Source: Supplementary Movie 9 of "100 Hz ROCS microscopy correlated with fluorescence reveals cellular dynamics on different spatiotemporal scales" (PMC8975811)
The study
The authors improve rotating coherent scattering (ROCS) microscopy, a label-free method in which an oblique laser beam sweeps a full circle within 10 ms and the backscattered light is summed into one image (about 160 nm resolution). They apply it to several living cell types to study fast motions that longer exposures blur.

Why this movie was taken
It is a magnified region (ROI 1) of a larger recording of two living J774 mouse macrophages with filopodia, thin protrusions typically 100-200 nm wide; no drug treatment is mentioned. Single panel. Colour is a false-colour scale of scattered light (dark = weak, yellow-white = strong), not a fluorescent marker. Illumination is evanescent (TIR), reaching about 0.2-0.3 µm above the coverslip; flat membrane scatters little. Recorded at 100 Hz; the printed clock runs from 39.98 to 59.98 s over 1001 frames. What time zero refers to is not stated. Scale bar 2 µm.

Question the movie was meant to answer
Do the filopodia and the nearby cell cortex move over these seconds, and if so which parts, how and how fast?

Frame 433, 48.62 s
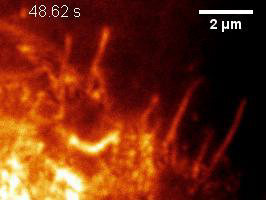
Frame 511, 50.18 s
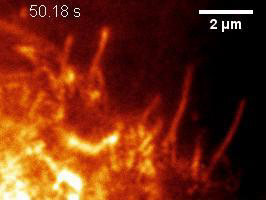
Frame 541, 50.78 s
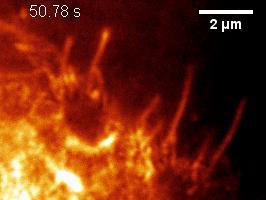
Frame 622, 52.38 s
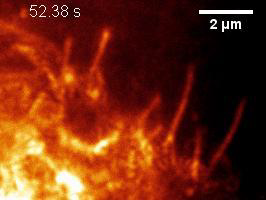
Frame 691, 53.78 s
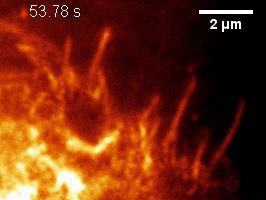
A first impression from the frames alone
A filopodium sweeps in and disappears at the ridge's outer end, and that arm of the ridge then flashes strongly. A slender filopodium rooted at the ridge's outer end comes into view at 49.30 s and is gone by about 50.0 s. At 50.22 s the same arm of the ridge becomes one of its strongest scatterers, with a short downward tail. It is strong again at 51.38 and 51.98 s. From about 52.5-53.7 s a bead-like extension is often visible beyond the ridge's old outer end. The notes treat the sweep and the pulses as separate events. A possible link is that the free filopodium folded back onto the cell and was absorbed into the fold, adding scattering material near the glass. This would be roughly the reverse of the hooked strand that springs free at 42.54 s. The link rests on one coincidence in time and place; beads had already flashed at this end at 48.02 and 48.42 s, so chance is a serious alternative.

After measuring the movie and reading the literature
A waving filopodium fades, but comes back
In one movie, a thin waving protrusion beside a bright ridge on a macrophage fades from view within a second, but faint images of a rod return in the same place, so it was probably not swallowed by the ridge.

What cannot be tested comes first. This movie has no height information and no membrane label, and I did not fit the root and length of the returning rod. Everything below concerns one filopodium and one ridge arm in one movie.

The first reader saw a filopodium vanish beside a ridge, after which the ridge arm flashed, and suggested that it was absorbed. The filopodium is real: it is visible in frames 465-499, at 4.2-12.5 SD in all 18 decoded images. It swings about 0.7 µm outward in 0.28 s, returns and fades while still upright. The rise in flashes is real too: 0 of 233 images before 49.28 s exceed 600 units, then 4 of 19 and 7 of 56, then 0 of 43. With lighter smoothing there is one earlier flash, at 48.02 s.

Three measurements speak against absorption. Arm brightness had already stepped up at about 47.8 s. Of four strong flashes during the swing, two precede the filopodium's last sharp images; the other two come as it fades, which would fit absorption. And a rod returns: after a clear gap, 31 of 54 images up to 52.3 s show excess signal in the same fan-shaped area. That compares with 0 of 183 before 47.3 s and 0 of 57 in each of two control areas. By eye a rod is visible in two of these returns. The returns are fainter than the first passage and often blurred.

The best account is a free filopodium waving in and out of the thin lit layer, beside a ridge arm that had become brighter and more variable. That it is the same filopodium, and that fading means rising, are inferences; shortening and regrowth or a second filopodium remain open.

A link between arm and filopodium is weak. Arm-end brightness and outward lean have a partial correlation of 0.20 (p 0.027), uncorrected for the several regions and periods tested, with nothing before 49.3 s. In the main swing the four strong flashes fall on images in which the filopodium is relatively dim, against the idea that both dip together.

None of four other movies showed absorption, but only sampled frames were viewed; one (movie 11) showed a filopodium with a detached shaft.

The source paper reports fast lateral motion of these filopodia and plots activity maps of this region, without this event. The nearest paper opened, PMC8960877, describes sweeping filopodia and cites about 0.19 Hz in macrophages. What is left as new is one example of fading and returning. The finding is ordinary once corrected.

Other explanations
1. Folded back and absorbed into the ridge. For: flashes above 600 rise from 0 of 233 to 11 of 75 images between 49.28 and 52.3 s, two of them as it fades. Against: brightness step before the swing, flashes before its last sharp images, rod seen again in the same area, no frame seen with it lying on the ridge. About 5%.
2. Shortening and regrowth, or a second filopodium at each return: rod length and root were not fitted, so not excluded. About 20%.
3. Filopodium and ridge end dip toward the glass together. For: arm end against outward fan signal, partial r 0.20 (p 0.027) at 47.4-54 s and 0.31 (p 0.036) after 50 s; the spot beyond the arm end 0.39 (p 0.007); mid arm, apex and left arm not significant. Against: eight regions and three periods tested without correction; nothing before 49.3 s (r 0.13, p 0.25); no sharp peak at zero lag; and in the main swing the four strong flashes fall on images in which the filopodium is relatively dim (middle strip 4.6, 5.0, 5.6, 3.4 SD, against 7.6-12.5 in most others). That spot may be the filopodium's own base. About 12%; compatible with the best account.
4. Illumination or display change: frame mean and left arm do not follow the flashes. About 2%.

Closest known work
Nearest opened: PMC8960877 (passages). Same: filopodia rotate and sweep about their base; it cites a periodic sweep of macrophage filopodia at 1.2 rad/s (0.191 Hz) from Zidovska and Sackmann 2011, not opened by me. Differs: here returns are irregular and roughly one per second, in one filopodium, with no rotation shown. PMC4964612 (passages): ROCS of a filopodium bending 7 degrees in 64 ms; no fading and return. PMC8975811 (source): fast lateral tip motion. PMC8355319 and PMC8375126 (abstract openings only): macrophage ruffles and filopodia by lattice light sheet. Left as new: only this single example of fading and returning, which needs no new mechanism.

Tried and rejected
Absorption by flash rate alone: the rate does rise, but order and returns contradict it. Co-occurrence above 580: 12 of 31 images with the filopodium out against 12 of 134 without, 6 of 12 against 10 of 87 after 50.04 s; shared slow trend, so not proof. Plain detrended correlation was as high in empty control areas (r 0.28-0.43 at 47.4-54 s), hence the background regression. The strict two-band detector found almost no returns after 50 s; its hits at frames 19 and 689 lie close to the neighbouring stump. The 53.74-53.82 s episode may be that stump too. Fan excess after 54 s (23 of 150 images) equals the control (23 of 150) and was discarded. The automated search in movies 8 and 11 gave mixed pixels. Not run: fit of root and length in each return.

